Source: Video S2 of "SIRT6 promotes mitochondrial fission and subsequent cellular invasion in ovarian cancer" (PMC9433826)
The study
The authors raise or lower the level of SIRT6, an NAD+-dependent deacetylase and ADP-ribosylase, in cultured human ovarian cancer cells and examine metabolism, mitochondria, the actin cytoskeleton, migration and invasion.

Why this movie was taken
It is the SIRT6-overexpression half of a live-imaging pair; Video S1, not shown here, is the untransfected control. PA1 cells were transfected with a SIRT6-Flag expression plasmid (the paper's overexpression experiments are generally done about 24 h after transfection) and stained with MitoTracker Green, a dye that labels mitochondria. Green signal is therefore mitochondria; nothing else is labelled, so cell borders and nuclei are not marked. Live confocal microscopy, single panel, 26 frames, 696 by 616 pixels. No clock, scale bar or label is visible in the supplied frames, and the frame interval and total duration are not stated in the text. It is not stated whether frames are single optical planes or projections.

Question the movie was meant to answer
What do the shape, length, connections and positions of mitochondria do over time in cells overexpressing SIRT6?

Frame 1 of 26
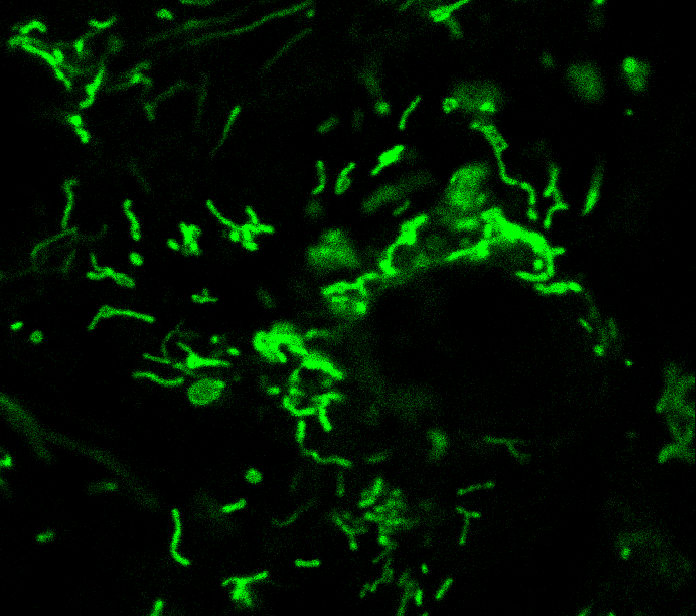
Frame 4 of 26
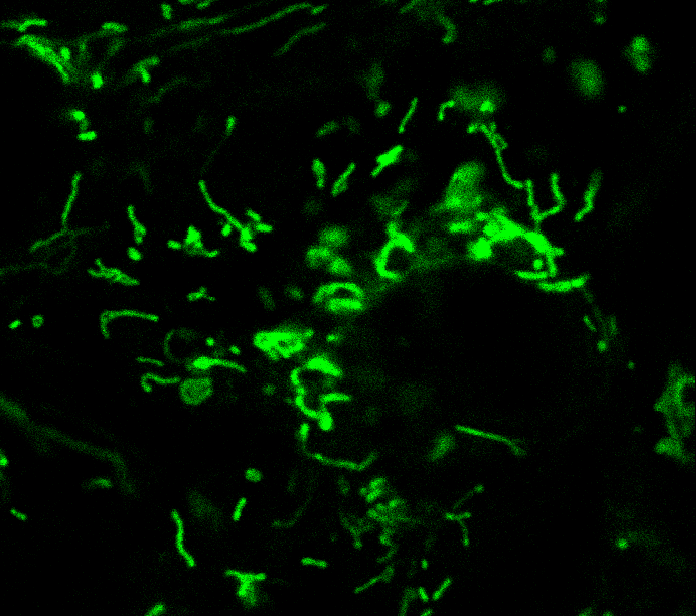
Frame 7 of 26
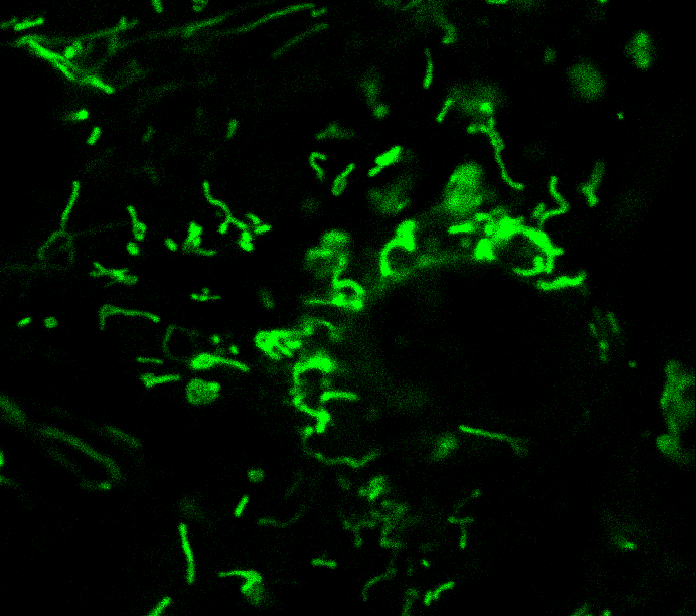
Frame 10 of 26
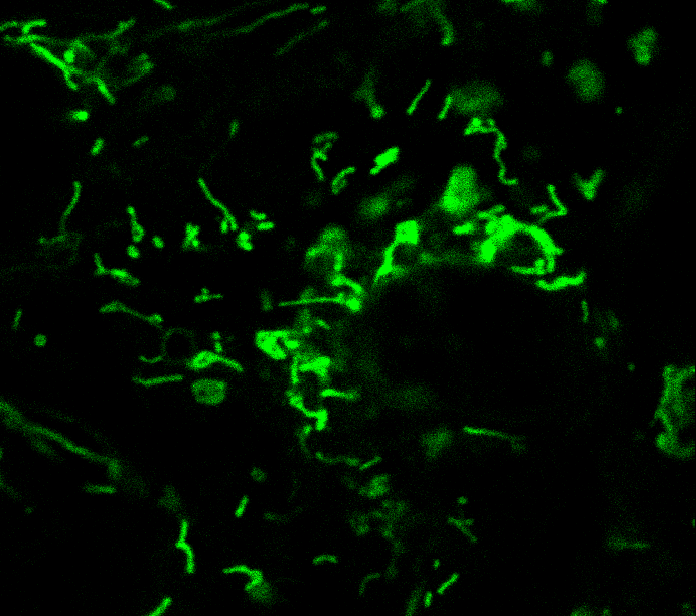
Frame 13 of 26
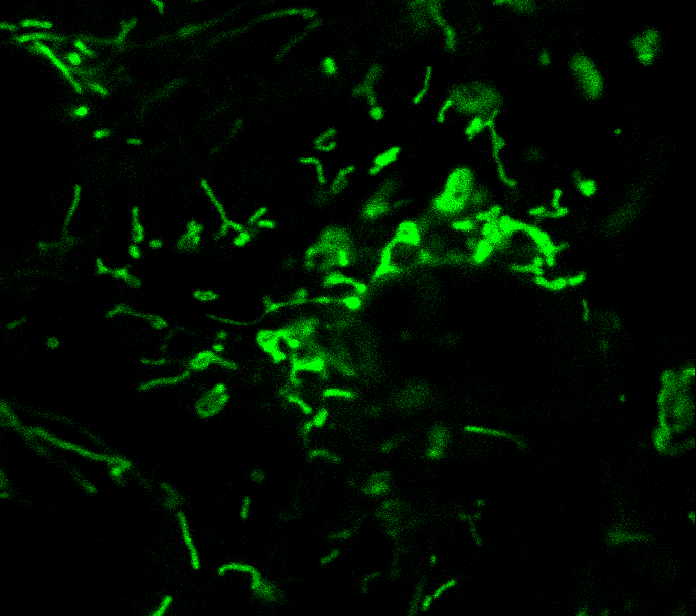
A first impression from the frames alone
One field contains an elongated mitochondrial population beside the short-rod population, possibly an internal transfection control. The elongated group at the margin keeps long, parallel, branched threads, while much of the outer cytoplasm of the central cell holds short rods and dots. Transient plasmid transfection is normally mosaic, and SIRT6-Flag is not visible here, so the two groups might be cells with different SIRT6 levels. If so, this field contains a better-matched comparison than Video S1. Cell shape, a narrow extension or focus could equally produce the difference, and it is not known which cell, if either, expresses the plasmid.

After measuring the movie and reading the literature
Long edge threads are no proven transfection control
One bundle of long mitochondria at the edge of one movie looks longer than the short rods nearby late on, but it was blurred at first and sharpened as the rods faded, and nothing shows whether it belongs to another cell or to a cell without extra SIRT6.

The test that would settle this, SIRT6 or Flag level in each cell, cannot be run: only mitochondria are labelled, no cell border could be recovered, and there is one bundle in one SIRT6 movie.

The question is whether long mitochondria at the lower-left edge belong to a neighbour with less SIRT6, which would make an internal control.

The threads are real. In frames 18-25 the bundle has a length-weighted mean of 108-173 px, depending on threshold, against 32-41 px for the western outer cytoplasm, and single long threads are plain by eye.

The comparison does not hold from frame 1. In frames 1-8 the bundle is a dim broad band and the ranking reverses, 22 against 64 px. The main thread then narrows from 9.4 to 4.9 px and brightens from 27 to about 130, while west and south each lose about 80% of their signal with little in-plane drift. I infer that the focal plane shifts relative to an uneven sample; vertical movement of the cells would look alike. In frames 11-17, when both are detectable, the longest bundle object is only 1.1-1.7 times the longest western one, although long objects remain a larger share in the bundle. So focus exaggerates the difference but does not create all of it. One measure disagreed: a contrast index fell in the bundle, which I attribute to noise.

There are not two clean populations. A thread of about 120-144 px lies beside the central nucleus and others cross the upper left. The bundle lies in line with short rods and abuts or joins a Y-shaped body in that chain. The one untransfected control cell filmed also mixes lengths in one arm.

In the paper, Fig. 4E shows the bundle undiscussed, and Fig. 4D plots mixed lengths in the SIRT6 group. Fig. S3C's SIRT6 field has two cells bright and one dim for p-DRP1, which favours patchy expression somewhat, but no figure viewed pairs SIRT6 or Flag with mitochondria. In stressed podocytes SIRT6 lengthens mitochondria, so length cannot reveal expression.

I judge cell shape plus focal plane most likely (about 70%), a low-SIRT6 neighbour about 14%, and unrelated cell variation about 11%. Against the shape reading, a SIRT6 cell in Fig. 5B has short pieces in a narrow extension. Cytoskeleton-linked mitochondrial shape is ordinary. The internal-control idea is untested, and apparent mitochondrial length in this one movie partly tracks focus.

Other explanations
(1) Mosaic transfection, bundle in a low-SIRT6 neighbour (about 14%). For: transient Lipofectamine-2000 transfection; Neuro2A with Lipofectamine LTX gave 30-50%; Fig. S3C's SIRT6 field shows two cells bright and one dim for p-DRP1, the kind of patchiness mosaicism would give, though p-DRP1 is not SIRT6; blot shows only about 2-fold bulk SIRT6, which does not exclude a mixture; the haze lane is dim. Against: no expression marker; no border or second nucleus shown; the bundle abuts the Y-shaped body in the rod chain; long threads also outside the bundle; an untransfected cell also mixes lengths.
(2) Different cells with ordinary variation unrelated to SIRT6 (about 11%). For: EV, SIRT6 and siSIRT6 fields all mix length classes. Against: separate-cell identity not shown.
(3) Pure artefact, length created by merging or overlap (about 3%). For: skeletons merge crossing threads. Against: single long threads visible in frames 15-25.
(4) Fission or rounding in the central cell during imaging (about 2%). Against: western objects fade rather than multiply (15 detections in frame 3, 4 in frame 25) and rods are already short in frame 1.
Dark lane as a cell boundary: haze 0.96 in the lane against 0.52 in a patch I assigned to western cytoplasm and 0.64 below the bundle, so no border can be drawn.

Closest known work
Nearest: PMC9433826 (passages, figures and supplement opened): same movie, same SIRT6-shortens-mitochondria claim at population level, mixed lengths plotted within the SIRT6 group. What is left over is only the unproved within-field comparison.
PMC10008531 (passages opened): mitochondrial orientation follows microtubules, which favour elongated organelles, in Xenopus melanocytes; supports cytoskeletal alignment as a possible cause; different cell, no SIRT6, not a test of this bundle.
PMC4263260 (passages opened): 30-50% transfection in Neuro2A, with an expressed protease acting in untransfected cells; mosaicism is ordinary, and an untransfected neighbour is not automatically a clean control; different cargo.
PMC9528772 (passages opened): SIRT6 overexpression lengthens mitochondria in Ang II-treated podocytes, the opposite direction; the effect is context dependent.
PMC8301041, PMC12162348 (not opened, a check abstracts): within-cell mitochondrial heterogeneity; ERK-dependent fragmentation.
Searches 22, 30 and 31 gave no mosaic within-field SIRT6 comparison; titles and abstracts only.

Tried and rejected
First low-threshold segmentation merged haze (UL maximum 532 px) and gave no usable separation; replaced by three stricter thresholds. A contrast-based sharpness index rose in fading regions and fell in the bundle, opposite to my focus reading; I judged it to track noise, and used fitted thread width instead. Haze borders: none found. Comparison in shared frames, added at revision: difference smaller than the late-frame figures, still in the same direction. Control body lengths (up to 653 px) merge networks and are not compared. The southern box does not shorten as it fades (length-weighted 43 early, 55 late), so fading alone does not shorten everything. No micrometre calibration.

